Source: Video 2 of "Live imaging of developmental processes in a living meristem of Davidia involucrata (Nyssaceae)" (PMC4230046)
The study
The authors built a low-cost automated epi-illumination light microscope to film one living male inflorescence meristem (floral unit) of the handkerchief tree for 30 days. They asked how the timing of flower initiation and growth depends on position on the floral unit, which is hard to infer from different fixed samples.

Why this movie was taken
It is the second part of the record, continuing on the same meristem after the objective was changed from 10-fold to 4-fold because the meristem had become too large. The branch tip was cut from a garden tree, dissected, kept with its cut end in tap water and enclosed in a moisture chamber. There is no treatment or fluorescent marker; colours are natural under weak indirect LED light. Each frame merges a focus stack of about 70 photographs into one sharp image; stacks were taken hourly and refocused by hand twice a week. The date and a 1-24 hour bar are printed, from 16 July 2011 to 30 July 2011. Scale bar 1 mm; its drawn length differs between the first and last frames.

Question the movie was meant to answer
How do the structures on this floral unit change in size, shape and colour over time, and does this differ between its base and its upper part?

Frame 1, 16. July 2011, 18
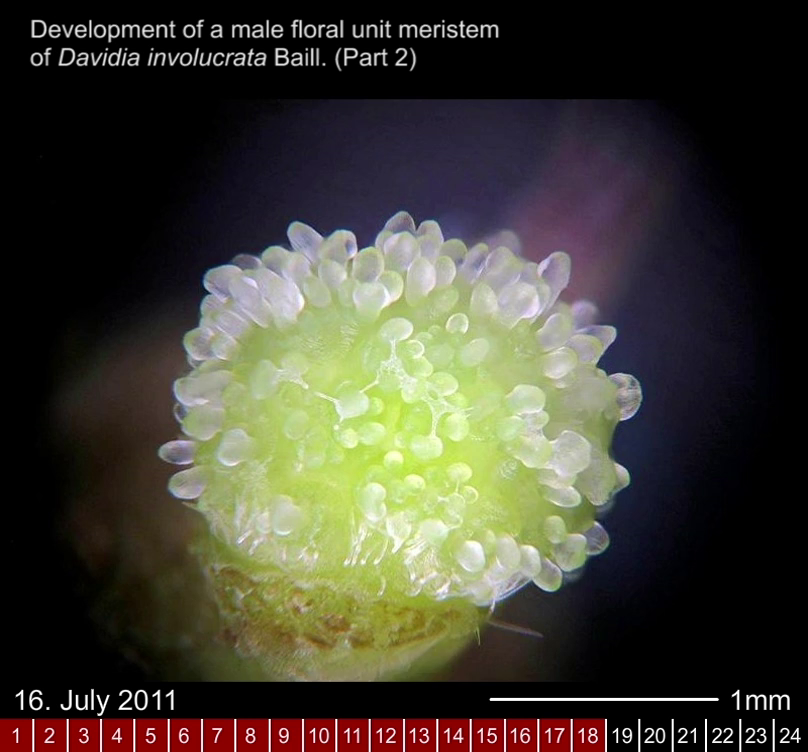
This is a living male floral unit of the handkerchief tree: a compact head in which a domed inflorescence meristem bears many small flowers without petals. In Davidia, a male flower is little more than a group of stamens, each maturing into a filament and anther. Cell division on the flanks normally raises the primordia, and cell expansion then enlarges them. The excised twig must support this with water taken up through its cut end, stored reserves and perhaps a little photosynthesis. Following one head hour by hour separates organs that start late from organs that start early but grow slowly, which fixed samples cannot do.

The head is already well past its bare-dome stage. Its green, probably chlorophyll-containing body carries dozens of pale, translucent, club-shaped outgrowths, mostly 0.1–0.2 mm long. They are probably young stamens, although their glassy look means swollen hairs or humidity-induced outgrowths cannot yet be excluded. They crowd the upper flank, while those on the face look smaller and rounder, partly because they are seen end-on. The base has fewer, among fine clear hairs above a browned band, probably wounded when the bracts were dissected away. Fine strands linking some outgrowths may be secretion. A single frame cannot show whether the sparse base is delayed or arrested.

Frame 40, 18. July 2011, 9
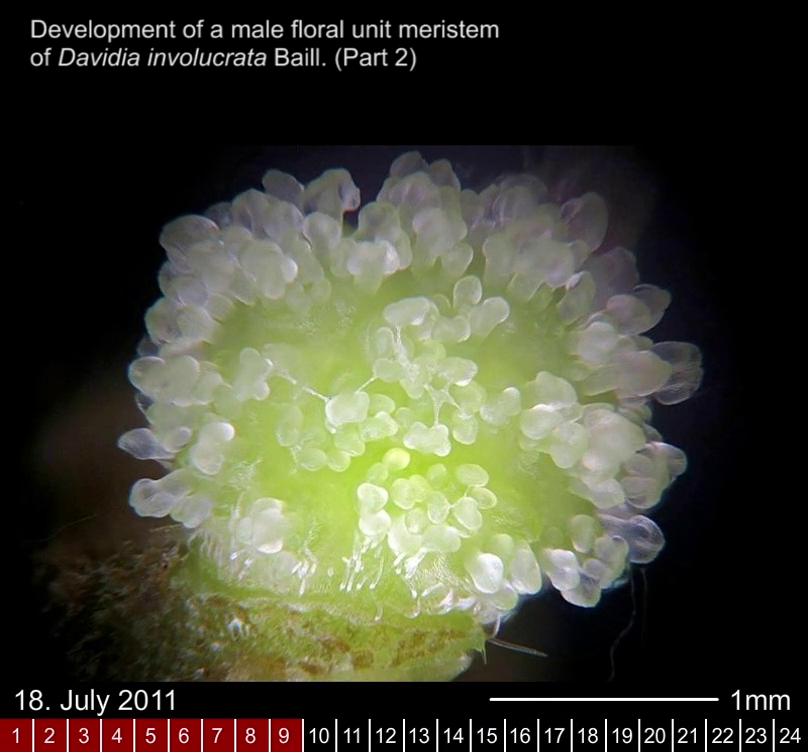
The floral unit is growing mainly by enlarging organs it had already started. Over 39 hours the head has widened by about a fifth, from roughly 2.1 to 2.5 mm across its outgrowths, with growth continuing through both nights. The outgrowths swell and push apart at the rim, while the green axis between them expands less, so water uptake and cell expansion probably dominate, with division adding cells. The cut twig is evidently still supplying them.

Many rounded tips have become broader and notched, often two-lobed, on both the face and the rim. This fits anther lobes bulging out where pollen sacs will form and favours stamens over hairs, although overlapping neighbours can mimic lobes and the glassy rim tissue may also be waterlogged.

The outgrowths on the lower face and near the base enlarge too, which argues against a general arrest there. They remain mostly smaller than those on the upper flank, so a later start or slower growth is still possible. The basal hairs change little.

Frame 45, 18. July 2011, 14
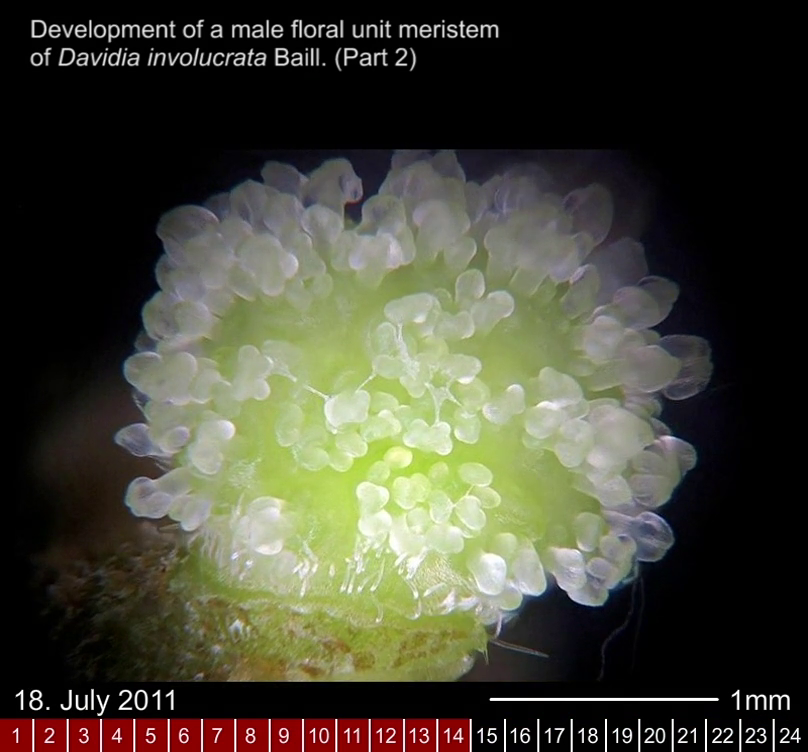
The head keeps expanding, at about 0.4% per hour, close to or slightly below the pace of the previous day and a half. Its width rises from about 2.55 to 2.6 mm in five hours, in small, fairly steady hourly steps. The browned stump below barely shifts, so this is tissue growth rather than a change of magnification. Late morning and midday bring no obvious spurt or shrinkage, which suggests that water uptake still keeps pace with cell enlargement, though five hours is too short to test for a daily rhythm.

On one flank, organ groups on the face and at the rim move outward roughly in proportion to their distance from the middle. The green axis beneath therefore probably expands too, carrying the young stamens apart, so its contribution may be greater than I suggested. The opposite flank moves less, through uneven growth or slight tilting.

I see no new primordia or clear new anther lobes. The basal organs persist but change too little to rank their growth against the upper ones.

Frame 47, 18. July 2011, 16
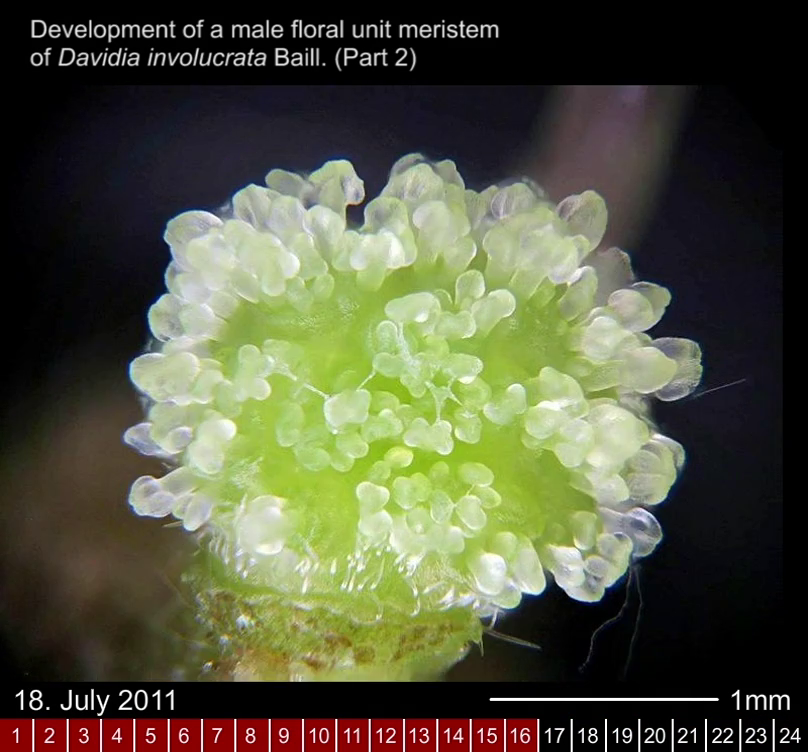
The floral unit shows no resolvable growth in these two hours, nor any convincing water loss. Its outline narrows abruptly by about 3% in the second hour, while the central organs nearly keep their spacing and the rim organs stay plump and smooth. Wilting should make them slacken or wrinkle, so a refocused stack that renders the deeper rim at a different scale is more likely. The greener axis and organs likewise cannot be read as new chlorophyll.

The sharper view strengthens the stamen interpretation: several outgrowths on the upper flank rise on short, pale stalks and widen into blunt or two-lobed heads, as expected of young filaments and anthers. They stand in clusters separated by bare axis, probably each a single flower. The basal clusters and hairs show no detectable change.

Because refocusing alters the width more than the preceding five-hour gain did, growth rates read over a few hours are uncertain, and only longer intervals give a secure rate.

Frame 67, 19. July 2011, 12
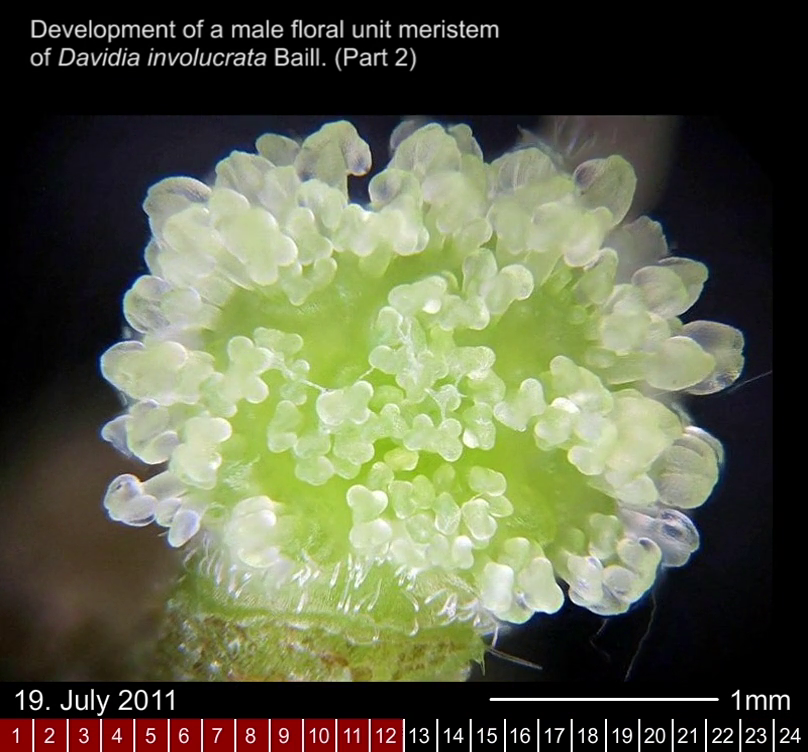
The floral unit resumes clear growth, with axis and stamens enlarging together. Over 20 hours its width rises from about 2.5 to 2.8 mm, a gain of roughly 8–11%, or 0.4–0.5% per hour, close to the earlier pace. Growth continues overnight, but successive focus stacks differ in scale by up to 2–3% in either direction, so night and morning rates cannot be told apart.

Organ clusters across the central face separate by about 9%, against 12–13% at the flanks. The green axis there thus nearly keeps pace with the rim now, whereas during the first day and a half it lagged well behind. Cell expansion throughout the head, probably with some division, carries the flowers apart without new primordia that I can see.

The stamens are also changing shape. Central heads have deeper clefts and some now look three- or four-lobed, as expected of anthers forming pollen sacs. On one flank, pale stalks lengthen beneath the heads, suggesting early filament elongation. Low rim organs enlarge in similar proportion but stay smaller and glassier, so the base is still growing, perhaps from a later start.

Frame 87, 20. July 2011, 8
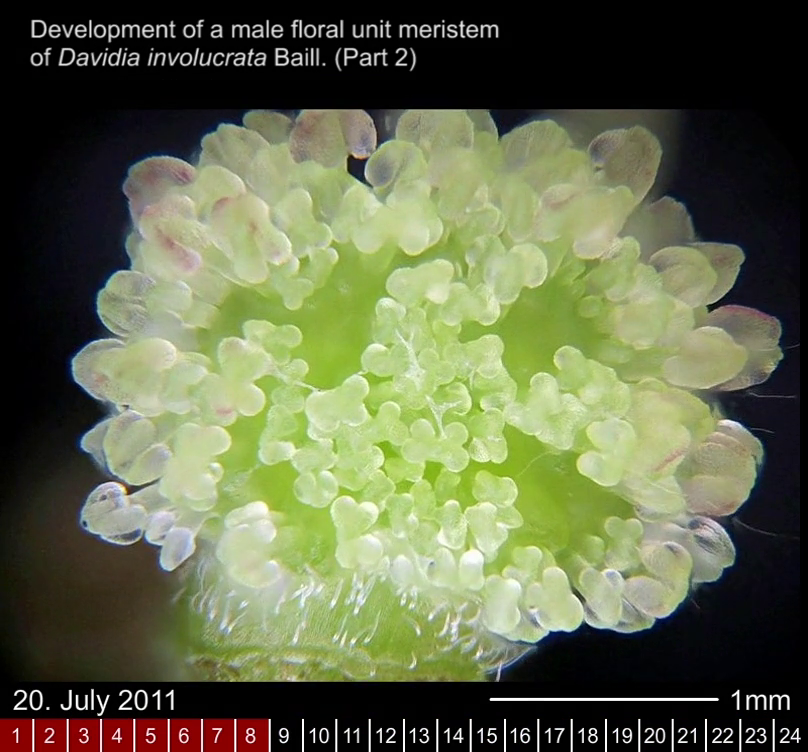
The largest anthers have begun to colour, so the floral unit is now differentiating as well as growing. From about 18–20 hours on 19 July a reddish pigment, probably anthocyanin made in anther surface cells, appears very faintly in rim heads of the upper half, then deepens until morning in patches and along lobe edges. By morning a few large heads on the middle flanks are tinted too. Most small basal and central heads stay uncoloured, so lighting cannot explain it. Immature Davidia anthers on trees are described as dark purple (PMC6760192), so this is probably a normal maturation step. Stress from excision or light could contribute, but the coloured heads stay plump and keep enlarging.

The head widens another tenth, from about 2.8 to 3.1 mm, with flower clusters spreading, so pigment accumulates without growth stopping. Growth is much the same before and after midnight, about 0.4–0.5% per hour, so I see no daily rhythm.

The upper rim heads also turn less glassy, favouring tissue maturation over waterlogging. Basal stamens enlarge about as fast as the rest but remain mostly clear, which fits delay rather than arrest.

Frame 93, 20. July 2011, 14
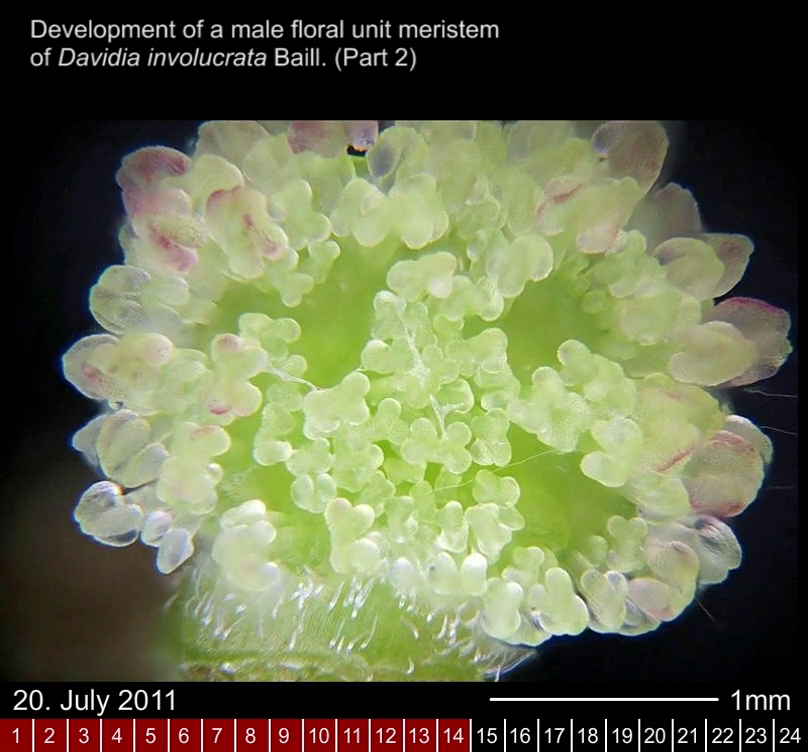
The upper anthers keep building up pigment, and maturation is now reaching smaller stamens farther in on the face. Existing patches deepen gradually, hour by hour, without moving, as expected if individual surface cells go on making anthocyanin and storing it in their vacuoles. On the middle flank, a cluster with only a faint blush this morning now has distinct reddish tips on separate lobes, while the lobes between stay pale green. Pigmentation therefore seems to start locally in each anther, perhaps at its most mature or most exposed cells.

The order still broadly follows position and size: large upper rim anthers lead, while the innermost stamens and the small basal ones on one side remain uncoloured. At the opposite base, a faint blush suggests that lower flowers are delayed rather than excluded from this programme.

The head expands by 2–3% in six hours, about 0.4% per hour and no slower than over the preceding night, so pigment synthesis has not yet been accompanied by a loss of growth. I see no new primordia.

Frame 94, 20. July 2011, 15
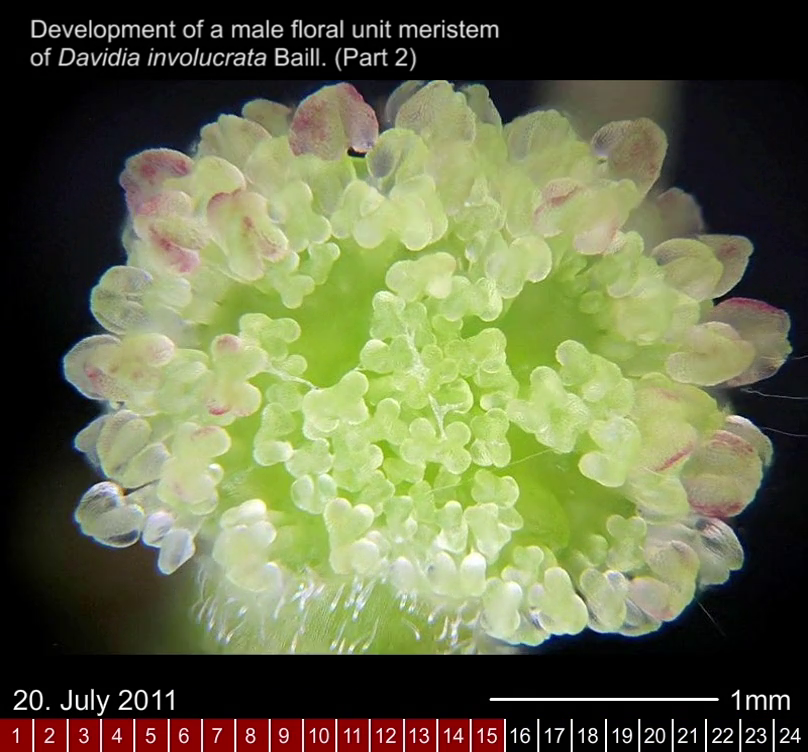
The floral unit shows no resolvable growth or new pigment in this hour: its width stays near 3.2 mm, and stamens on the face and base keep their shapes and spacing. At 0.4% per hour, one hour would add too little to measure. The organs stay plump, so water supply still appears adequate.

The camera field has been shifted up, so the uppermost stamens, partly cut off since this morning, are whole again; they are not new growth. One broad, two-lobed anther there, nearly 0.4 mm across, carries dense speckled pigment over both lobes, probably anthocyanin filling many individual surface cells. Several similarly large neighbours remain pale green. This supports early pigmentation in the upper region but qualifies my earlier rule: size and position do not fully predict colour. Neighbouring stamens probably differ in developmental age, although differences in local exposure or stress could contribute. The small basal stamens remain mostly uncoloured.

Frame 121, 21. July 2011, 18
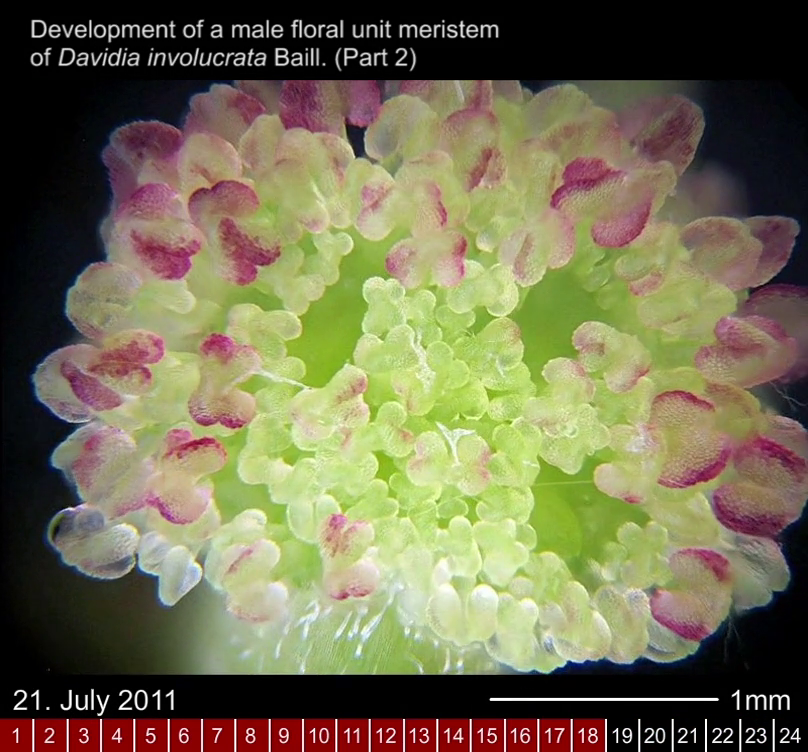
The anthers are now strongly pigmented, and maturation has spread across the head to some inner and basal stamens. In already coloured anthers the tint, probably anthocyanin, deepens in place all evening, night and day, while a fainter speckle of cell-sized dots spreads over the lobe faces. On one flank, bands follow the outer edges of opposite lobes and leave the middle pale, which suggests a pattern set within the anther rather than by light exposure alone.

Basal anthers barely tinted a day ago now carry vivid patches, and small central heads begin to blush. This strengthens delay over arrest at the base, though some basal stamens stay clear. Position is only part of the timing: a large glassy rim anther remains almost colourless beside red neighbours.

Clusters on opposite flanks separate by roughly a tenth in 27 hours, about 0.35% per hour and so somewhat slower than the earlier 0.4–0.5%, while the central face now spreads at least as fast as the rim. I see no new primordia, so the programme here is enlargement and differentiation.

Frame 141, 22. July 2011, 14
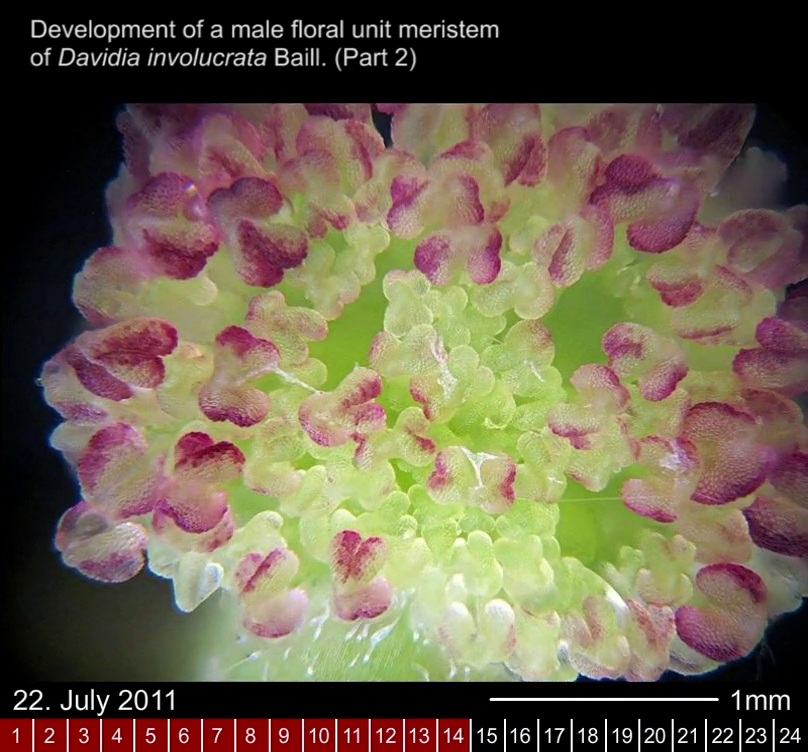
The wave of anther maturation is moving inward: stamens near the middle of the face that were barely blushed yesterday evening now have vivid pigment along their outer lobe edges. The tint deepens gradually through night and morning, and fresh blush appears in adjoining pale heads. The same edge-first pattern in large rim anthers and much smaller central ones supports a programme set within each anther. Pigmentation probably tracks developmental stage rather than a fixed size.

The base is catching up unevenly. On one side, a clear, glassy stamen turns pink and less translucent; on the other, several neighbours gain faint streaks. There a clear liquid drop also appears late in the evening and spreads over the small lower-face and basal stamens by morning. It could be condensation or fluid exuded by the plant, and it blurs these stamens, so their paleness must be read with care. Almost colourless large rim anthers also blush, so they were late rather than excluded.

Flower clusters separate by roughly 5–7% in 20 hours, slower again at about 0.25% per hour. Growth therefore continues alongside pigment synthesis, probably mainly by cell expansion, with no new primordia that I can see.

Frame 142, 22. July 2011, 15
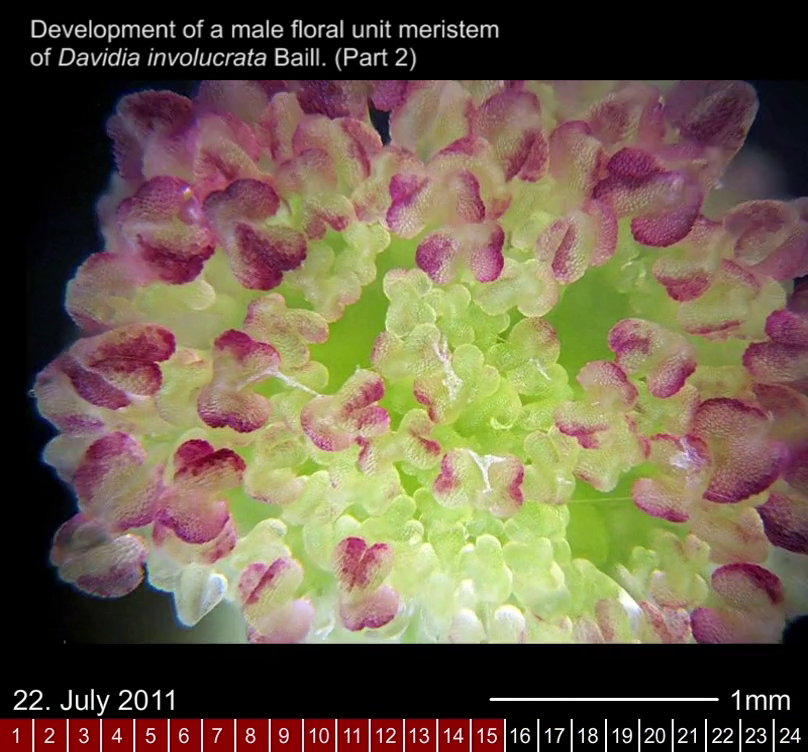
The floral unit shows no resolvable developmental step in this hour. Each anther keeps its own pattern of pigment: the paired outer-edge bands on the central stamens and the heart-shaped patch on a basal anther match an hour ago. This is expected if anthocyanin builds up over many hours inside fixed surface cells. The smallest inner stamens stay pale green, and the anthers stay plump, so water supply still appears adequate.

The whole face appears about 2% larger, centre and rim alike. At the recent pace of about 0.25% per hour, an even enlargement of that size is mostly a change of view or focus, since the field was reframed at the same time, so I would not call it a growth spurt.

The reframing brings more of the uppermost stamens into sight. Most carry pigment across much of their lobes, though a few keep broad pale areas. This supports earlier maturation in the upper region, with neighbours still differing in stage. Part of the base is now cut off, so its stamens will be harder to follow.

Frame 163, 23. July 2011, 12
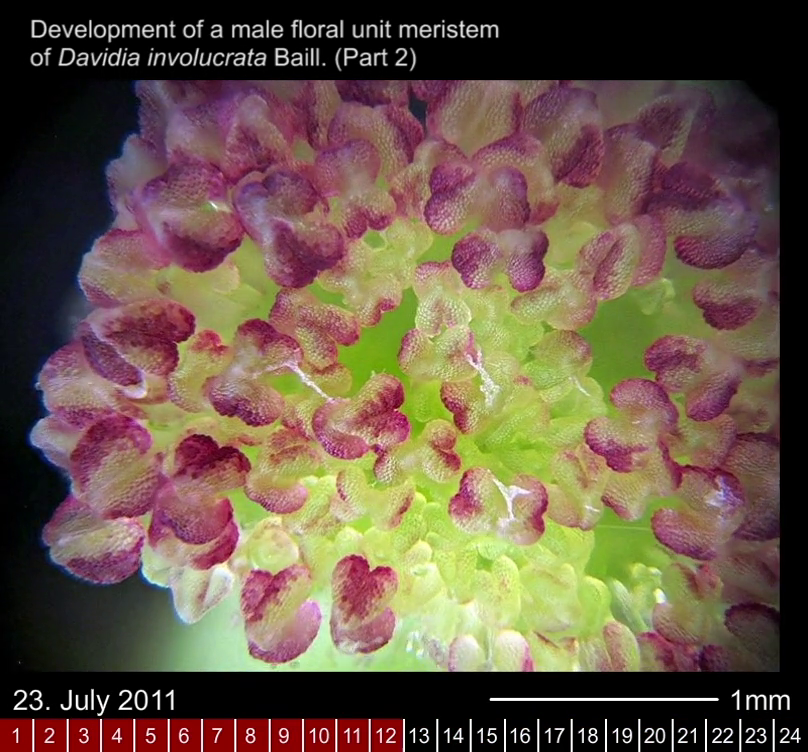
The maturation programme is now reaching many of the stamens that had stayed pale, both on the lower face and among the upper central flowers. On the lower face, one almost colourless cluster blushes along its edge by late evening and deepens overnight. A smaller two-lobed head beside it follows by morning, with bands on its outer edges. This order supports a programme set by each stamen's own age, with probable anthocyanin appearing first at the edges.

In basal anthers that coloured earlier, pigment spreads from patches over more of each lobe, presumably as more surface cells join in. A glassy basal stamen gains only a faint pink trace and the smallest heads remain pale, so the base is still a mix of stages. The liquid drop still covers several of the youngest stamens on the lower face; faint streaks appear in them nevertheless, so being wetted does not block their pigmentation. The upper anthers look darker too, but dimmer lighting there makes that uncertain.

Flowers across the face separate by roughly 5–7% in 21 hours, about 0.25–0.3% per hour, so expansion continues at its recent pace. I see no new primordia.

